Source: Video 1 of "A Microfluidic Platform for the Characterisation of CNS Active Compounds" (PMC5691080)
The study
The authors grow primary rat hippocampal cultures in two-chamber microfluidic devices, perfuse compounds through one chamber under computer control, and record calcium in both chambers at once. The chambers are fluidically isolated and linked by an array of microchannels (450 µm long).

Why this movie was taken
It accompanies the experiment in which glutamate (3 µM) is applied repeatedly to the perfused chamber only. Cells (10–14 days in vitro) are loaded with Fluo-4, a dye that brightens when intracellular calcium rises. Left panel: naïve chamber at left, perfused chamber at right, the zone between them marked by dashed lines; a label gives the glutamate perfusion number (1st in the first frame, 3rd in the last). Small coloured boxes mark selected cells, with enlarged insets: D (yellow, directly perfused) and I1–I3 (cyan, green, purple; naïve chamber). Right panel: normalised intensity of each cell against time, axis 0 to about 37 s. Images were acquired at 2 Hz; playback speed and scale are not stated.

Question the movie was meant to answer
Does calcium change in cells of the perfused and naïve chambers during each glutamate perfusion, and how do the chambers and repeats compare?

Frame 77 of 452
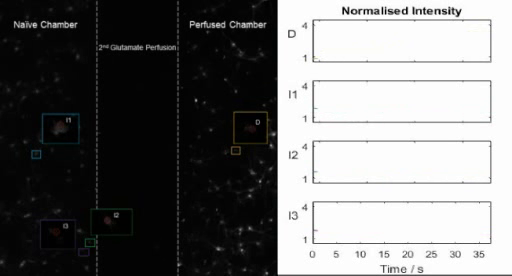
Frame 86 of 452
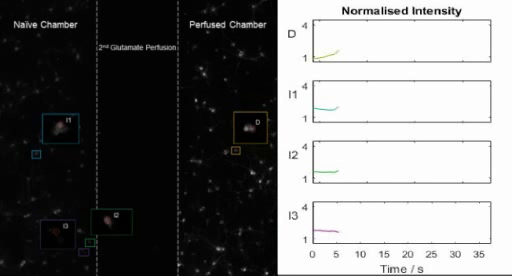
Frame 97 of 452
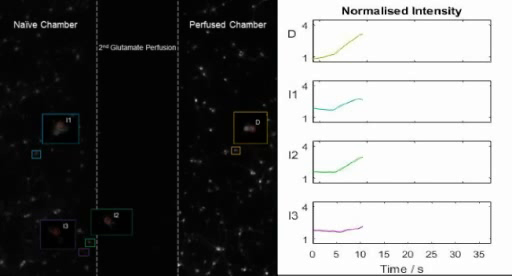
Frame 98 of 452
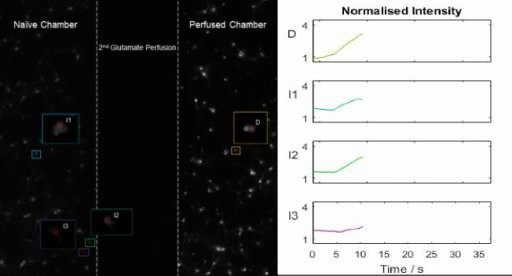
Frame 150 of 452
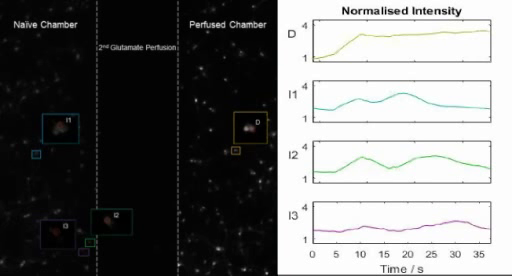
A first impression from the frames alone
Naïve cells load calcium in sequence, starting with the cell farthest from the channels. Seen: ignoring the misplaced images at about 4.5–10 s, the enlarged I1 rises at about 12–14.5 s, I2 at about 14.5–15.5 s and I3 at about 18.5 s, after D is already loaded. I1 and I2 later fall in that order, and I3's curve peaks last. Known: leaked glutamate should reach cells beside the channels first and last longer, and axonal conduction over this distance takes milliseconds. Inference: I1 may be recruited early by a direct axonal input and then excite the local network over seconds, or a slow modulatory or mixed neuron-glia process may carry the sequence. The I1-to-I2 step looks too fast for a typical cultured astrocyte wave.

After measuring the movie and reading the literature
Three untreated-side neurons brighten at staggered times
During the second glutamate dose, three highlighted neurons in the untreated chamber brightened one after another, but with only one cell far from the channels, a changing order between doses and a block of out-of-order images, no outward-in or inward-out rule can be read from it.

Two tests that the claim needs could not be made: mapping onset against distance over many naive cells, and counting similar sequences without glutamate. The movie is too compressed for the first and shows no unstimulated stretch for the second. What follows rests on three author-picked cells, one far and two near, over three doses in one experiment.

The staggered rise is seen. In the second dose the insets pass half-rise at about 14-14.5 s (I1), 15.5 s (I2) and 18.5-19 s (I3), in both renderings of the same data, and peak in that order. The exact lags depend on threshold: at 25% I2 crosses first, and I3's steepest rise is near 27 s.

The order is only partly repeatable. Peaks run I1, I2, I3 in one dose of three. At half-height of the main rise I1 precedes I2 in two of three, and I3 is last or tied in all three. In the first dose I2's main rise comes before I1's, though I1 has a smaller, earlier transient; in the third I3 stirs first. A leading tendency of I1 is therefore not excluded, but one far cell cannot show a rule about distance.

The first reader's suspicion of misplaced images is well supported. Frames 86-97 enter and leave with jumps of 12.6 and 8.7 over 90 perfused-field spots, against 0.27 typically, and on leaving, I2 halves in one image. They resemble frames 113-121 in forward order, but plateau frames resemble each other too, and only the I1 inset tracks the dated frames reliably. The source position is thus likely, not proven. About six seconds at response onset may be missing (inference), and I1 is already raised afterwards, so its true start may be unseen.

The drawn curves probably include this block: averaging the displayed order reproduces them far better than averaging without it for the naive cells, although the best smoothing lag varies. The early peaks under G2 in Fig 5a may therefore be partly an ordering artefact (inference).

Cause is untested here. The paper's TTX and cell-free-chamber results and calcein control favour synaptic drive over leak. Variable recruitment into network activity is the simplest reading; published two-module cultures show variable recruitment delays, but of tens to hundreds of milliseconds, so the seconds here need repeated bursts or gradual calcium loading. Direct axonal drive of I1 and a glial process remain possible without independent support.

Fig 5a already plots the staggered peaks; the text never discusses order or distance. Interest is low.

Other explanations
1. Far cell I1 is driven first by a direct axon and then excites the local network. About 0.10. For: I1 before I2 in 2 of 3 main rises, and the earliest I1 transient in perfusion 1. Against: I2 first in the main rise of perfusion 1, I3 first to stir in perfusion 3; one far cell only; possible hidden onset. Mechanism untested.
2. Slow modulatory or neuron-glia process. About 0.07. For: I2-I3 lag of about 3 s over about 65 µm gives about 20 µm/s, glia-like (established knowledge). Against: I1-I2 gives about 400-600 µm/s; TTX sensitivity in the paper. Untested here.
3. Glutamate leak. About 0.03. Against: reverse pressure and flat naive calcein signal; cell-free-chamber control in text; near cells not first in perfusion 2.
4. The early images are a real synchronous event in its right place. About 0.05. For: the drawn curves and Fig 5a contain it; a plateau can match by chance and three of four inset time courses do not track reliably. Against: abrupt entry and exit of the whole field and one-frame falls of I2 and D.

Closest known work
PMC5691080 (opened): nearest; same cells and the staggered peaks in Fig 5a. Left over: an onset-by-distance reading, which these data do not establish, and the displaced block.
PMC4841573 (opened, passages): nearest independent paper. Connected cortical modules pass bursts conditionally with variable delays of tens to hundreds of ms, put down to recruitment time. Same: delayed, variable network recruitment. Differs: electrodes, no glutamate, far shorter delays, modules rather than single cells.
PMC4500931 (opened, passages): bursts cross tunnels between two wells with latency depending on tunnel number. Differs: population latency, electrical stimulation.
PMC3704672 (search abstract only): leader neurons fire early in bursts; order depends on stimulation site.
PMC6554329 (search abstract only): network inhomogeneity governs where bursts start.

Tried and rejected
First inset regions were about 25 px off; redone with the red soma overlay. Codec error as cause of the block: its edges in the second rendering (312, 324) do not fall on the codec steps (301, 313, 325). Block relocation by curve fitting: no clear origin found, so moved or duplicated is unsettled. Onset against distance over 49 naive spots: abandoned, only 15 reproduced at r > 0.7 between renderings, and the field follows the I1 and I3 insets poorly (r 0.01-0.83). My earlier statement that the order holds in 1 of 3 perfusions was too strong: I1 precedes I2 at half-height in 2 of 3.

